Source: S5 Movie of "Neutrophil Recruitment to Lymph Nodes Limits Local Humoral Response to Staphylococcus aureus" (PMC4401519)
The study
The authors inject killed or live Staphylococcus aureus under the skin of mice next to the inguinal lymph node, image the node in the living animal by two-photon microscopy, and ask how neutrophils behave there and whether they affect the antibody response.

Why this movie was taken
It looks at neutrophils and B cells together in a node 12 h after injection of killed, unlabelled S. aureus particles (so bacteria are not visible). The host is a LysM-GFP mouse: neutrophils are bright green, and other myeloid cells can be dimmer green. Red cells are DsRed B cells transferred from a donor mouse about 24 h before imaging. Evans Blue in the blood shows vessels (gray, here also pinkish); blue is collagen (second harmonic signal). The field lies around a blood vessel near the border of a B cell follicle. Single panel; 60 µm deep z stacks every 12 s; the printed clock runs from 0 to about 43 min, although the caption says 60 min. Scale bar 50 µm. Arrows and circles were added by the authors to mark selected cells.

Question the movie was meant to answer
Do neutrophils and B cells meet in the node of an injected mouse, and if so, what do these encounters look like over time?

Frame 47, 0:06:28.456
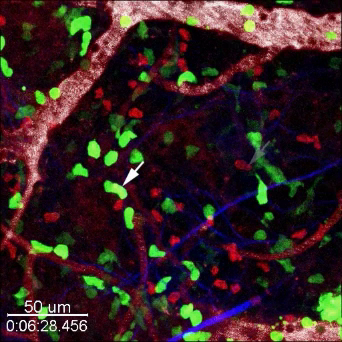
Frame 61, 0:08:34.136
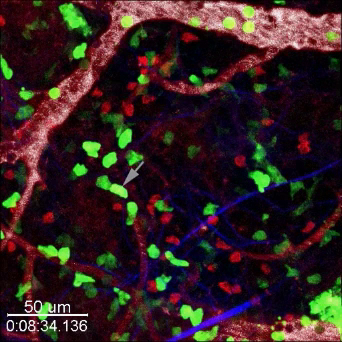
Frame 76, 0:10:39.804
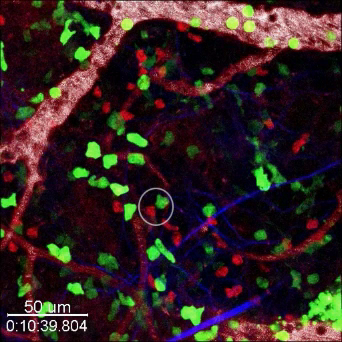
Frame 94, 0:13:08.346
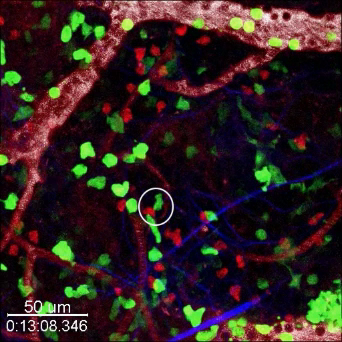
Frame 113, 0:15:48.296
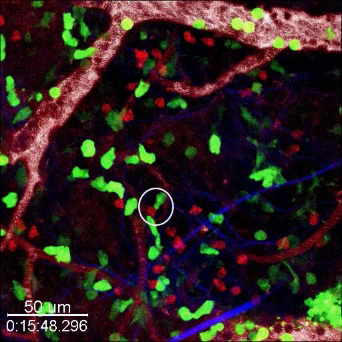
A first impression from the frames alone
A neutrophil wedges between a B cell and its long-term dim GFP partner, and the pair does not re-form. In the frames, one B cell overlaps a dimmer perivascular GFP cell, giving mixed DsRed/GFP signal, in sampled views from about 4:45 to 18:16. A bright neutrophil arrives by about 18:51, passes over the B cell and at 20:56 lies on its vessel side, where the dim GFP overlap had been. By 22:05-23:13 the B cell is clear of GFP on that side, and diffuse GFP lies along the vessel. The notes treat this as a visit to a threesome. The sequence also fits a neutrophil physically or chemically ending a myeloid-B cell contact, which is one way neutrophils could reduce B cell access to antigen. Cause is inference: the B cell may have been leaving anyway, and the overlap may be in depth only.

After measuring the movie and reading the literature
Neutrophil visit coincides with one B-cell pair parting
In a mouse lymph node, a neutrophil squeezed past a B cell and its dimmer neighbour just as the two stopped overlapping (one event), but across the movie such pairs came apart about as often without a neutrophil visit.

The sequence is real, once, in projection. The claim that the neutrophil ended the contact is not supported: depth and depletion cannot be tested here, and the one test that could be run found no difference. Gap >1.2 um followed in 5 of 22 visited and 27 of 113 unvisited windows of B cells that had been touching dim GFP for about two minutes; >0.7 um in 8 of 22 and 37 of 113. Averaging per cell gives the same null. The method recovers the index event, at the 0.7 um cut only.

What is seen. Two B cells, not one, use the same perivascular spot. The first lies against a dim GFP cell to frame 42 and walks off, gap 0.6 to 8.5 um by frame 56, nearest bright neutrophil 17 um or more away. A second appears at the vessel side at about frames 58-64 and overlaps a dim cell; the green channel suggests that this dim cell stays while another passes. Green within the B-cell outline then falls from 62 to 32 before any neutrophil arrives. The neutrophil reaches the B cell at 134, covers it, curls round its edge and is past by about 154. When the B cell is visible again, green is 12-14 and it has moved 2.6 um, against at most 1.7 um in earlier windows. The dim cell stays within about 1 um in projection to about 166; the gap reaches 2.7 um only later. Overlap is not seen again.

What speaks against my reading. The last of the overlap goes during the visit. Paired B cells also moved further when visited (median 2.50 against 0.95 um; 8/17 against 16/86 moved 2.6 um or more; p=0.07), though not across all B cells (13/68 against 101/600), and only 10 of 16 moved more than before their visit. Covered cells are hard to outline, which could inflate this. A passive nudge therefore remains open.

What is untested: cause, true contact, the dim cell's identity and any effect on antigen access. S4 is too coarse; S6 had one visited pair, which stayed together.

The source paper already shows neutrophils wrapping B cells and leaving (text; S2C Fig), including a perivascular visit of minutes (Fig 4F). Serial transient B cell contacts with interfollicular macrophages and DC-covered exit sites at vessels are published. What is left as new is a single three-cell episode without a demonstrated effect.

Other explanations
1. Passive nudge (about 22%): the crossing neutrophil shifts the B cell about 2.6 um. For: timing and shape, displacement jump, paired visited B cells move further, 8/17 against 16/86 at >=2.6 um, p=0.07. Against: across all B cells visits do not raise displacement (median 1.08 against 0.92 um, p=0.15; 13/68 against 101/600), only 10/16 paired visited cells moved more than before their visit, and a covered cell's outline or track can jump, which favours visited cells. The wider gap opened after the visit.
2. Projection only (about 17%): the cells were never at one depth and the dim cell slid sideways while hidden. For: flattened 60 um stack; both cells masked in 134-147. Against: the dim cell curves along the B-cell border. Not testable here.
3. Neutrophil actively ends a myeloid-B cell contact (about 4%). For: one coincidence; pair stays apart. Against: no excess separation in visited pairs, earlier decline, unvisited separation at the same spot.
4. Drift, fading or splice (about 2%). Drift about 0.1 px at the visit, slow fading only (red mean 57 to 39 over the movie), repeated frames evenly spread.

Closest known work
PMC4401519 (source, passages opened): same wrapping, transient neutrophil visits to B cells near vessels; nearest known. What is left as new is only the dim third cell in one event, with no shown effect. PMC4574315 (passages opened): B cells make repeated transient contacts with interfollicular macrophages; ordinary making and breaking, no neutrophil cause. PMC9715433 (passages opened): T and B cells prefer to leave the HEV sheath at sites covered by CD11c+ DCs, which may explain B cells beside dim cells at a vessel; no neutrophil visits to such pairs in the passages read. PMC6754587 (not opened, abstract): neutrophils in resting nodes, enriched in the interfollicular zone. From memory, a paper on neutrophils shortening T cell-DC contacts after adjuvant is a lead; three searches did not find it, so it is untested.

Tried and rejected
First B-cell mask slid onto the red vessel; discarded, and re-segmented round hand-set centres with outlines checked by eye. First visited/unvisited test found no visits because covered B cells were lost; rejected as blind, redone with gap bridging until it found the index event, then run at three settings and on S6. Per-cell averaging and a displacement test added on re-check: separation stayed null, displacement of paired visited cells came out higher (against my reading), displacement of all visited B cells did not. A swap of dim partner at frames 82-100 looked likely in colour frames but the green channel favours one cell staying while a second passes. Drift, fading, repeated frames checked. S4 too coarse.

